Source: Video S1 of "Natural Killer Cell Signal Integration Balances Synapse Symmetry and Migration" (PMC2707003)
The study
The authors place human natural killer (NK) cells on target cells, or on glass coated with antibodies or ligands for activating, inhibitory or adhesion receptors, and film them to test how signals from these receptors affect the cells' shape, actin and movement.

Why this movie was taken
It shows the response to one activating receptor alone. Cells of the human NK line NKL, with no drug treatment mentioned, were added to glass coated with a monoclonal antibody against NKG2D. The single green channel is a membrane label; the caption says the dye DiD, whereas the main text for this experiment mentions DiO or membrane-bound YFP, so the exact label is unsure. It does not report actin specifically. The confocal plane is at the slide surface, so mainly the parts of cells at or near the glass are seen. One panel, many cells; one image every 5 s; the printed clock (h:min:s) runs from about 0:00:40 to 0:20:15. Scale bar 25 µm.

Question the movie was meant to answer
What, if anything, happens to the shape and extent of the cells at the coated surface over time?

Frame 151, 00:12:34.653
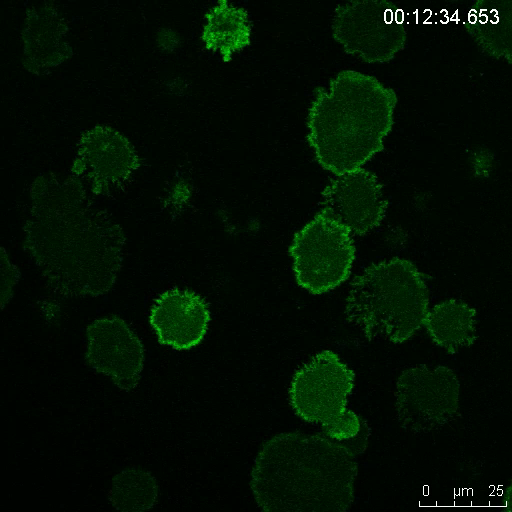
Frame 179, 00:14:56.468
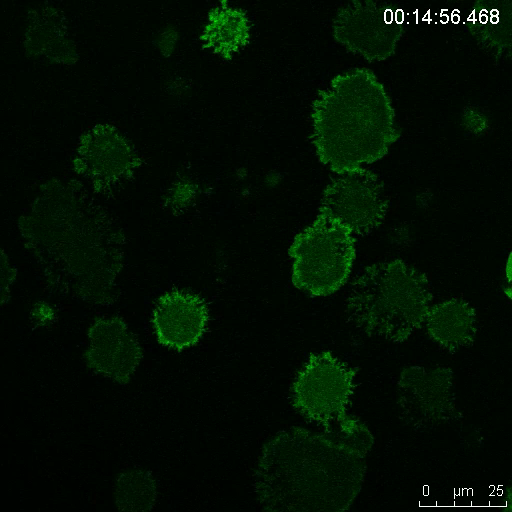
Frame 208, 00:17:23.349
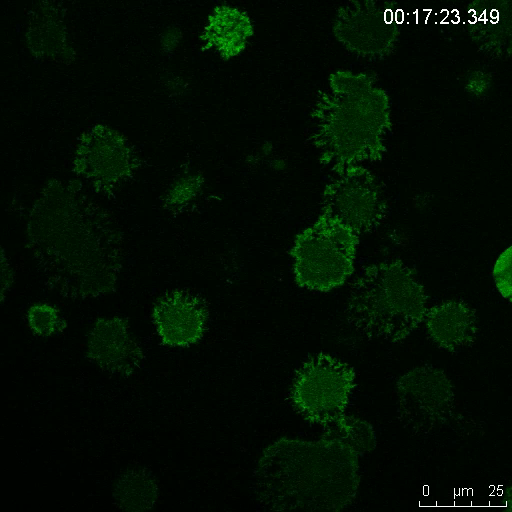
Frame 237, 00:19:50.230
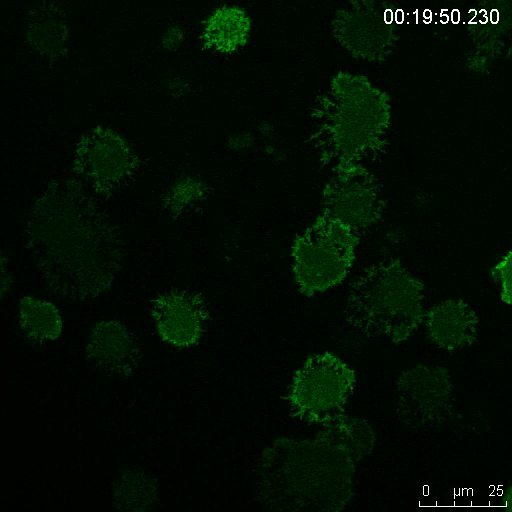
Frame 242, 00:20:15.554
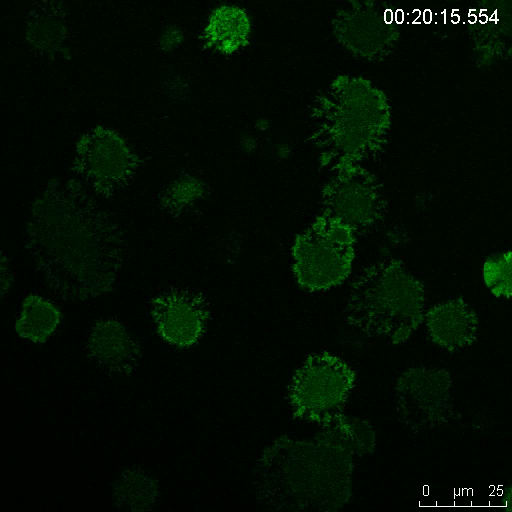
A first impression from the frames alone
The filled sheet withdraws behind fixed outer tips, so spikes lengthen without growing outward. Seen: short spikes on the uppermost spreader's left flank become long strands with dark gaps while the outer tips barely move and the filled core narrows. Other older cells develop the same geometry. Inference: membrane peels or contracts away between sites still held by NKG2D antibody, leaving retraction fibres. Outer diameter would then overstate the contact that remains. One activating receptor may drive spreading yet fail to sustain a sealed contact. New filopodia growing outward are less likely because the tips do not advance.

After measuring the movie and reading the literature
Shrinking killer cells leave pinned strands behind
After spreading on glass coated with an antibody to one activating receptor, some immune killer cells draw in their flat skirt along part of their edge but leave thin strands mostly stuck in place, so the spikes lengthen chiefly because the skirt pulls back and not because they grow outward.

Not tested, because the movie has no such arm: what anchors the strands, whether myosin pulls, and whether another ligand would keep the contact filled. What follows is geometry.

NK cells on NKG2D antibody spread as a disc, then shrink. The paper says so and cites this movie. The first reader adds that the sheet leaves strands whose outer ends stay put. That is right for some cells, not all.

I followed strand ends and sheet edge separately in nine cells. In four, at both thresholds, the edge of fringed sectors moved in 1.7-5.7 µm while the ends moved 0.0-0.4 µm. Three more met the criterion at one threshold only, and in one of these the ends moved in 2.5 µm. Two failed; in one of them the fringe had formed before the window. Around the whole perimeter only two or three cells met the criterion, because much of the edge retreats bodily. In the uppermost cell, the reader's main example, the sheet lost 31% of its area and the outline 15%, and kymographs show upright strand ends beside a slanting edge. The lower-centre example is weak: 92% of its outline is still filled.

If strands were growing, they should occupy new glass. In five cells with free glass, 26-228 µm² was vacated and 0-10 µm² gained late, against 54-321 µm² gained during spreading. Growth is not absent: in the uppermost cell 11-18 of 60 flank rows moved outward by over 0.57 µm. So 'fixed' means 'mostly fixed'.

A global artefact is unlikely. Drift is at most a pixel, onset is spread over 5.6 minutes, and one late lander is smooth at the end. Local lifting of the sheet above the focal plane remains possible. Dimming matters for the three threshold-dependent cells.

Retraction fibres are the ordinary explanation. The glass carried poly-L-lysine under the antibody, so NKG2D bonds are only one candidate anchor. That one receptor cannot sustain a sealed contact is not shown; large filled cores remain at 20 minutes.

No other movie repeats it: 0 of 3 opened. The NKG2D-only actin movie ends at 358 s. The paper's figures, all viewed, mark no such strands. Its fixed-cell areas at 6 min should be little affected; its edge was checked against IRM. The nearest later paper opened reports tails on rituximab and steady contacts on MICA. What remains new is a small, partial instance of a textbook behaviour.

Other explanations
1. New filopodia growing outward (5% as main cause): the measure sees 54-321 µm² of new ground in spreading but 0-10 µm² late, 5 of 5 cells. Against me: 11-18 of 60 rows moved outward in one cell, so some growth coexists.
2. Focus drift (5%): a late lander is smooth at the end (filled 133, envelope 141 µm²; n = 1), onset times differ over 5.6 min, and smooth and fringed edges coexist in one cell. Local lifting of the sheet just above the plane is not excluded.
3. Bleaching or threshold (3% for the four robust cells; real for the three threshold-dependent ones): core signal fell 8% in the uppermost cell and up to about 25% in others.
4. Photodamage as trigger (15%, not exclusive): untestable here; but contraction also occurs on target cells.
5. Poly-L-lysine as anchor (about 35%): it lies under the antibody; no test here separates the two.
6. Whole-edge retreat without pinning: true of much of the perimeter, so it coexists.

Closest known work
Nearest opened:
- PMC2707003 (source; opened): same cells, same contraction. Left as new: strands with nearly stationary ends in 4 of 9 cells, and the split of filled against outer area.
- PMC6122987 (opened, passages): NK cells on rituximab trail long thin tails excluded from the area measured; on MICA the contact keeps a similar size by IRM, which differs from the shrinkage here (other cells, surface and times).
- PMC9047714 (opened, passages): myosin IIA loss delays B-cell contraction after spreading; no strands in the passages read.
- PMC9367451 (opened, keyword passages): NK actin retrograde flow; no retraction strands there.
Not opened (abstracts only): PMC10715734 (Arp2/3 and B-cell contraction), PMC9950420 and PMC7617726 (retraction fibres, migrasomes).
Retraction fibres behind withdrawing edges are textbook (established knowledge). I found no open paper measuring them in NK cells on NKG2D antibody, but the search covers open titles and abstracts only.

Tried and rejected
- First radial test: few spike angles, threshold-dependent. Against my reading: in the uppermost cell at thresholds 0.5 and 0.65 tips moved in 1.9 µm (core 7.1-7.2), in lower-left 1.6-3.1 µm, in centre 0.4-1.3 µm; the small far-right cell had 0-1 spike angles. Replaced by a check, which keeps the lower-left failure.
- New-ground test in tight boxes: boxes nearly filled, so zero was partly forced. In a check against f150-175 the lower-centre cell had 4-11% and the far-right 2-9% on new ground. Replaced by a check (5 cells; the far-right cell not included).
- Fitted area rates: filled loss not faster in 3 of 9 cells (lower-centre, right-centre, far-right).
- Three of 12 cells never reached the fringe criterion, one a late lander.
- IRM in S8: too coarse.
- Ten searches (nine listed plus none further run) gave no direct match; in fact nine were run.

